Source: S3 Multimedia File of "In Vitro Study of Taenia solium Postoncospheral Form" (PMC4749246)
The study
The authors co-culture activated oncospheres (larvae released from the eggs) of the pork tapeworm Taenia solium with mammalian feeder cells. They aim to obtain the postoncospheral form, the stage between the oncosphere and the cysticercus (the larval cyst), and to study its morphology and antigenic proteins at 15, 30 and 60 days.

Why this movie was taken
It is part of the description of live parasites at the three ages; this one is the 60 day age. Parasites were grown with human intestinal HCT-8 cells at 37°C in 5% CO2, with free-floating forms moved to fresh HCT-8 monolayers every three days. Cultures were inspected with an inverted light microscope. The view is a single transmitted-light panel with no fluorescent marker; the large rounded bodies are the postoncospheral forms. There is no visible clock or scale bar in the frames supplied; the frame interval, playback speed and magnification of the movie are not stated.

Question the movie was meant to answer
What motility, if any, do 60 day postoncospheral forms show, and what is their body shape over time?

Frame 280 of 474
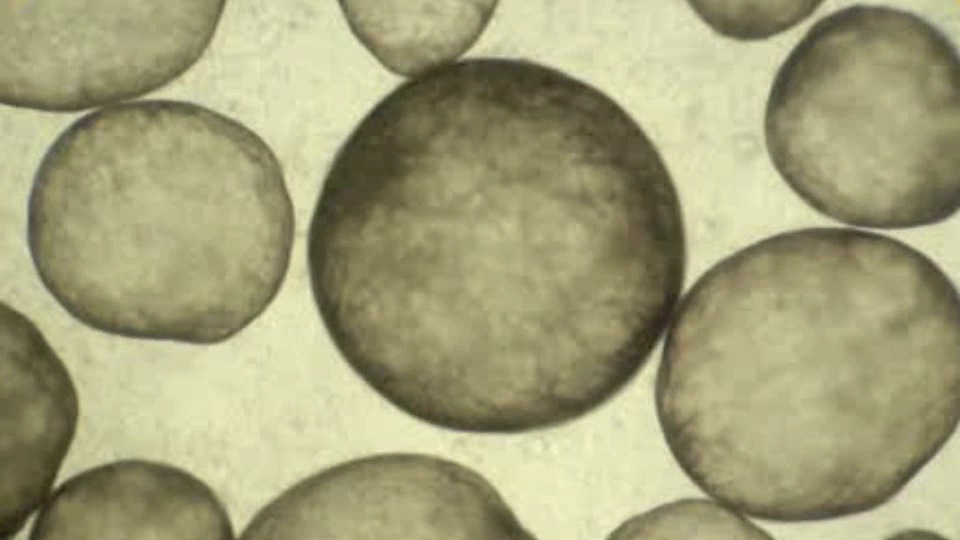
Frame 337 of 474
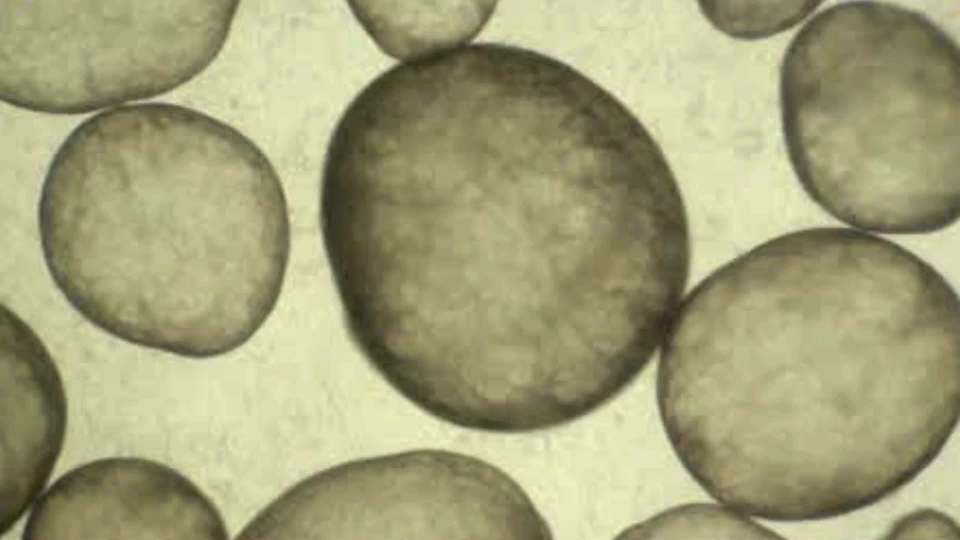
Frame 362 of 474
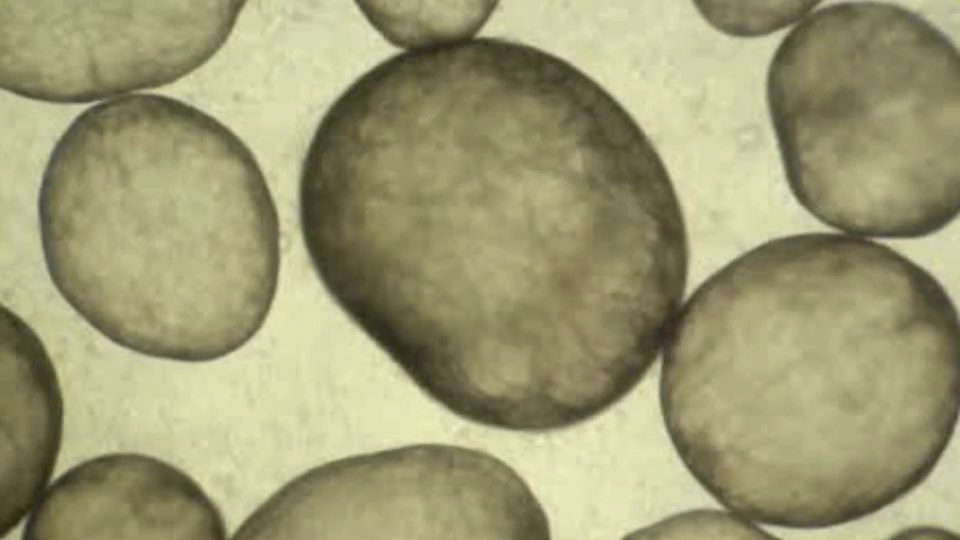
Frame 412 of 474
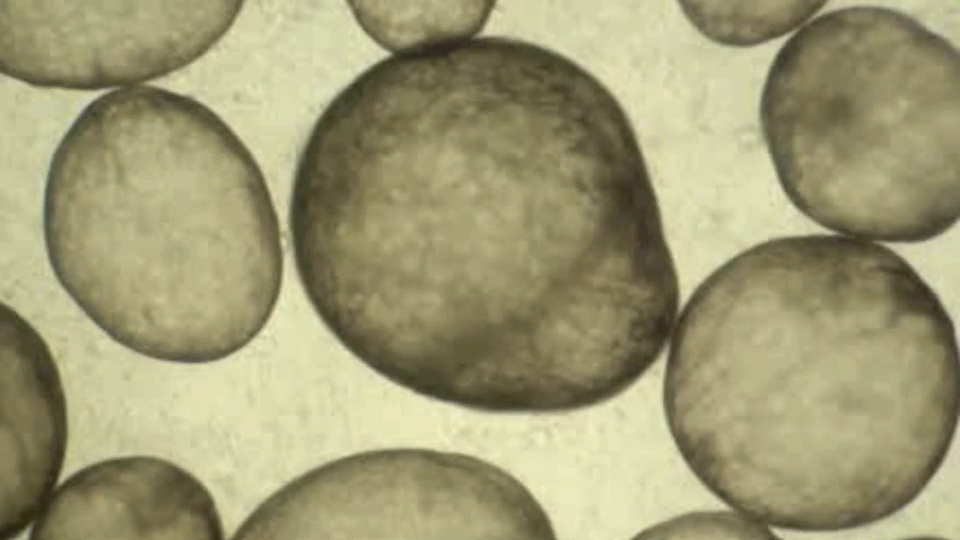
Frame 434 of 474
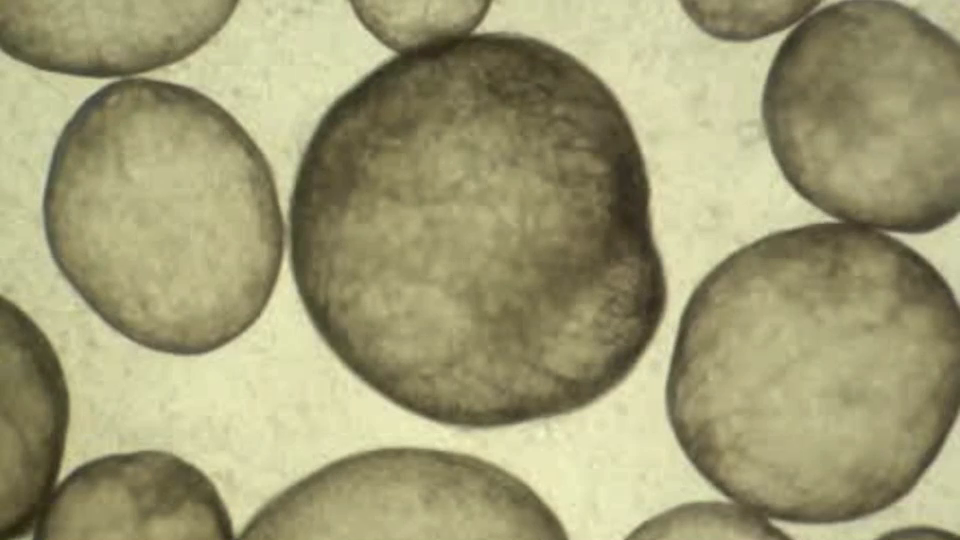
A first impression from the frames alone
One contraction behaves as a tilted, pivoting band running toward one end of a scolex-less bladder. Seen: the indentation starts at the shoulder (about 284-311), slides down the flank facing the small larva (325-379), and is joined by flattening and then a dent on the opposite flank that also moves toward the lower end (392-419). A dark band crosses the face between them (406-419). One end then keeps sliding over the lower margin while the dent on the other side stays put and deepens (433-434). Because both flanks move toward the same end, this looks more like peristalsis along a body axis than a wave circling the rim. Established: circular and longitudinal muscle produce peristaltic-like contraction in cysticerci of a related species. Inference: the bladder may already have a functional axis before any scolex is recognisable. A single larva and an unknown frame interval limit this.

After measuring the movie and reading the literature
Tilted squeezing band crosses a headless tapeworm bladder
A young pork tapeworm bladder with no visible head squeezes with a slanted band that slides toward one end, and three squeezes in this one animal advanced the same general way, which resembles the squeezing already known from a related species.

What cannot be tested comes first. One flat view cannot show whether the band closes on the hidden face, muscle was not stained, and nobody followed this larva to see where a head would form. Everything below concerns one larva in one movie.

The larva is a fluid-filled bladder with no visible scolex. I traced its outline in every frame and mapped curvature and wall darkness. The first reader's description holds. Between frames 285 and 430 a dark patch, followed by a concave dent, slides along the flank facing the small larva, from about 145° to 280°. The opposite flank moves the other way round, from 57° to 0°, where its dent stays and deepens until about 457. The right-hand curvature path jumps once, but a separate dark patch there moves steadily from 34° to 12°. A dark band joins the flanks from about 392. Wall texture turns by no more than 7°, so the larva is not rolling.

Do other pulses agree? A dark patch on the left or lower side advances toward the lower-right end in 3 of 3 pulses, and a right-hand patch does so in 2 of 3. Evidence against a clean ring is real: in the earliest pulse the flanks are out of step and the curvature tracker found no movement; in the middle pulse the right-hand crease moves the wrong way; a fourth patch hardly moves before the movie ends; and a whole-field velocity fit explains 13% of the variance or less. The complete form is clear in only 1 of 3 pulses. The favoured end also lies beside a touching neighbour, which may set the direction. The small left larva shows no clear travelling band, so 1 of 2 larvae measured shows one.

The likeliest account is a tilted, peristaltic-like contraction. In the 30 day movie a band moves along a visible axis, away from the protuberance (by eye only).

The source paper already shows a protuberance at one end of scolex-less forms, including one at 60 days, but describes no wave. The nearest paper, on Taenia crassiceps, reports ordered circular and longitudinal muscle driving peristaltic-like contractions, includes a scolex-less strain, and shows buds polarising before the scolex forms. Another says Taenia bladders lack head-tail polarity at first. What remains new is small: the traced path of single contractions in one oncosphere-derived Taenia solium form. An early functional axis is possible but unproven.

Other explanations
1. Wave circling the rim (about 15%). For: left-hand dents go counter-clockwise in 3 of 3 pulses, and in C the right crease does too. Against: the right flank goes clockwise in B and, by its dark patch, in A. 2. Two or more unconnected local contractions (about 17%). For: the right dent persists and deepens after the left fades; C is one-sided; A's flanks are out of step; no view of the hidden face. Against: the joining band and matched approach in B. 3. Direction imposed by the neighbour touching near 330-345° for most frames up to about 412: not a rival to the contraction but to the inner axis (about 35%). Against it, weakly: the uncontacted lower end of the small larva also stays bulged near 297°. 4. Rolling, drift or focus artefact (about 3%): rotation 7° or less and real concavity.

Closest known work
Nearest: PMC11196405 (opened, passages). T. crassiceps cysticerci have ordered circular and longitudinal muscle said to drive continuous peristaltic-like contractions in vitro; the ORF strain lacks a scolex; WFU buds polarise before the scolex forms. Same: peristaltic-like movement, scolex-less bladder, axis before the head. Left as new: the path of single contractions traced in one 60 day, oncosphere-derived T. solium form. PMC4778295 (opened, passages): Taenia bladders are muscular and motile, but Taenia metacestodes are said to lack antero-posterior polarity initially. PMC3658878 (opened, passages): Echinococcus cyst-wall muscle lacks global arrangement and the cyst is non-motile. PMC6435196 (opened, passages): T. solium and T. saginata forms move and grow a protuberance; no waves found in the passages read. PMC6420996 and PMC11172544 (opened, passages): T. crassiceps motility assessed, no wave direction in the passages read. PMC4749246 is the source.

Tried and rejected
Whole-field velocity fit: r2 0.13 or less, not used as support. Greedy curvature tracking returned stationary dents for pulse A (both flanks) and lost C; these count against a clean wave in A and C. Small left larva: mainly standing elongation with a bulge near 297°; its dents shift only about 10-15° at a time and give no clear two-flank travelling band. S2 segmentation leaked into background, discarded. A puckered patch near 330° could be a pole but lies at the contact. Otsu threshold failed on the translucent interior. My first draft linked the A right dent from 44° to 345°; the peak list jumps, so that link was withdrawn and the dark patch used instead.

